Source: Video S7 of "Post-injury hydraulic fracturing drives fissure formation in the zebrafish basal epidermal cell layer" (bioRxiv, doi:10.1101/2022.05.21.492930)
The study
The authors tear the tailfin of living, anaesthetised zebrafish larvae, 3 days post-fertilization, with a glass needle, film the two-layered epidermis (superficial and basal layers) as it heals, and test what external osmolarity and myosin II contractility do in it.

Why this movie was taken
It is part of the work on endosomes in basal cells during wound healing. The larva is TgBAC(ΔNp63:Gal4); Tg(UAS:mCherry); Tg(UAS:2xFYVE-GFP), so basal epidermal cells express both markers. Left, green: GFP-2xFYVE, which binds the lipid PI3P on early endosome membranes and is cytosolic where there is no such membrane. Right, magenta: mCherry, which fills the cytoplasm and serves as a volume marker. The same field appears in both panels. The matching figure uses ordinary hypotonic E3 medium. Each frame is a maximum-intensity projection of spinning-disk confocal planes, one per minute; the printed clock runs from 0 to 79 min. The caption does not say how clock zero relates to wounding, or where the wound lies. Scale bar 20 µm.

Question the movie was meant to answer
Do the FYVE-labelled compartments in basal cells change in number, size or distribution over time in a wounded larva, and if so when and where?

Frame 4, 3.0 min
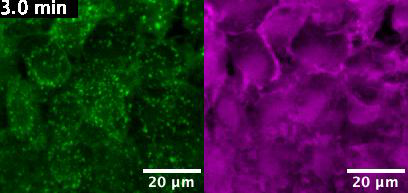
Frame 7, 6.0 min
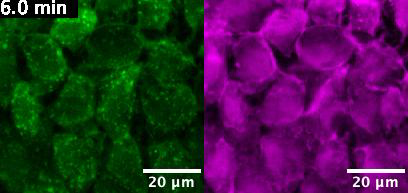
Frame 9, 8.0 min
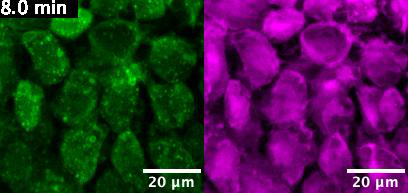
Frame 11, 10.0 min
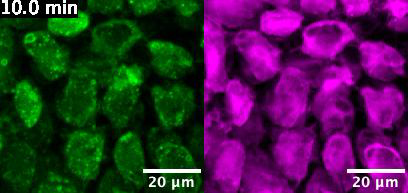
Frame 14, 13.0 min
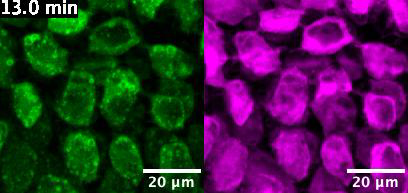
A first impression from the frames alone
The giant vacuole may descend from a dim space present before the cell finished rounding. Seen: at 3-6 min two neighbouring upper cells each have a bright mCherry rim beside a dim region. In the left cell this region fills or disappears by 8-10 min. In the oval cell it stays as a dim centre, narrows, and becomes the mCherry hole that gains a FYVE ring at about 22-25 min. Inference: the compartment may come from fluid trapped in a cup, a fold or a space beneath the cell that sealed, rather than from growth of an endosome. That would be a very large engulfment of wound-derived fluid. The early dim centre could instead be a thin region that only later became a closed vacuole.

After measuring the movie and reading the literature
A giant vacuole may begin as trapped fluid
In one measured cell of wounded fish skin, a hollow-looking centre already about 8 micrometres wide became a giant vacuole with an endosome coat minutes later and then shrank, so it probably did not grow from a small vesicle; whether it began as wound fluid caught under or on top of the cell is untested.

The deciding tests, side views, a membrane marker and a dextran pulse, do not exist for this cell. So whether its vacuole began as open wound fluid is untested.

After a zebrafish tailfin is torn, outside water opens fissures around basal epidermal cells, and the cells later hold large PI3P-coated vacuoles. The first reader proposed that the largest vacuole in Video S7 came from a dim space present while the cell was rounding.

The observation largely holds for one cell. At frames 3-8 two neighbours show a bright edge beside a dim side; one fills, the oval one does not. The dim centre is tracked reliably from frames 10-12 (overlap 0.83-0.96 to frame 34); before frame 9 continuity is by eye. The hole stays near 50-65 square micrometres to frame 26, then shrinks to 18. The FYVE ring strengthens at frames 25-29. Against a simple story, the hole widens from 50 to 65 at frames 17-21, its centre brightens near frame 20, and the ridge score is already middling at frames 11-16 because the cell rim scores too.

Two faults of the movie matter. The panels drift out of register by up to about 6 micrometres; after correction ring and hole coincide. The figure's '10 mpw' and '30 mpw' panels resemble frames near 21 and 60, so clock or labels are off about twofold.

Two further cells look alike by eye: one at the right edge of S7, near padded pixels, and one in hypotonic S5, without FYVE. The S5 region is mottled, so fusion of small vesicles remains a serious rival. Other vacuoles in S7 do not follow the pattern: the left neighbour's small ring is there by frames 10-11, and a middle-cell hole appears by frame 40 without a clear forerunner. Isotonic and blebbistatin larvae were not surveyed.

Capture of a pocket at nearly full size is my best reading for the measured cell (0.6); that the pocket was open to outside fluid is a further inference (0.4). The paper's electron micrographs show suitable geometry: domes over fluid and an apical cup. Thin cytoplasm explains part of the early dimness, since FYVE dots lie over it.

The paper already attributes large vacuoles to macropinocytosis and prints this cell before and after, without linking them. Sealing of cups into macropinosomes is known. What is left as new is one traced origin, and its scale.

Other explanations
1) Foam of small vesicles fusing in place (about 0.2): S5's mottled dim half smooths only at 17-20 mpw, which fits coalescence; strands of a thin roof would look alike. In the S7 cell no FYVE-ringed small vesicles lie inside the centre, but FYVE-negative ones cannot be excluded. 2) Thin cytoplasm early, separate vacuole later (about 0.2): FYVE dots lie over the dim sides at frames 3-8, the left cell fills, and the centre brightens near frame 20. The stable outline at frames 12-34 argues against it. Probably part of the truth for frames 3-8. 3) Already closed but PI3P-negative vacuole by frame 10: compatible with early capture; ring delay cannot date sealing. 4) Nucleus: unlikely, since free mCherry normally enters nuclei (inference) and the hole matches a shrinking FYVE ring. 5) Display or registration artefact: rejected for the hole-ring match.

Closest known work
Nearest, opened: source preprint 10.1101/2022.05.21.492930 (no PMC id found): same cell and vacuole, macropinocytosis of fissure fluid proposed; left as new is only the traced origin of one vacuole at nearly full size, with late FYVE. PMC8355319 (opened, passages only): macrophage macropinosomes form by ruffle closure and PI3K-dependent sealing; same general idea, differs in cell type, marker (AktPH) and no wound or fissure. Not opened, abstract openings only: PMC8590015 (Phafin2 on newly formed macropinosomes), PMC9203271 (macropinosome shrinkage by ion exit), PMC4179697 (review of cup closure and phosphoinositides), PMC7721437 (same lab, earlier wound study). Ten or fewer searches found no paper tracing a giant vacuole to a fissure pocket in skin; open-access titles and abstracts only.

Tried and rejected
Half-height contour before frame 9 (unstable, not used as evidence). Phase correlation between panels, replaced by local normalised correlation. FYVE-dot counts over the centre (0-2, too low). Ridge score as sole date of ring onset (cell rim also scores at frames 11-16). Pixel matching of Fig 6A to frames was not possible (figures not on disk); matched by eye. Enlarged Fig 2C refused as calls ran out. No area was measured for the right-edge or S5 cells.

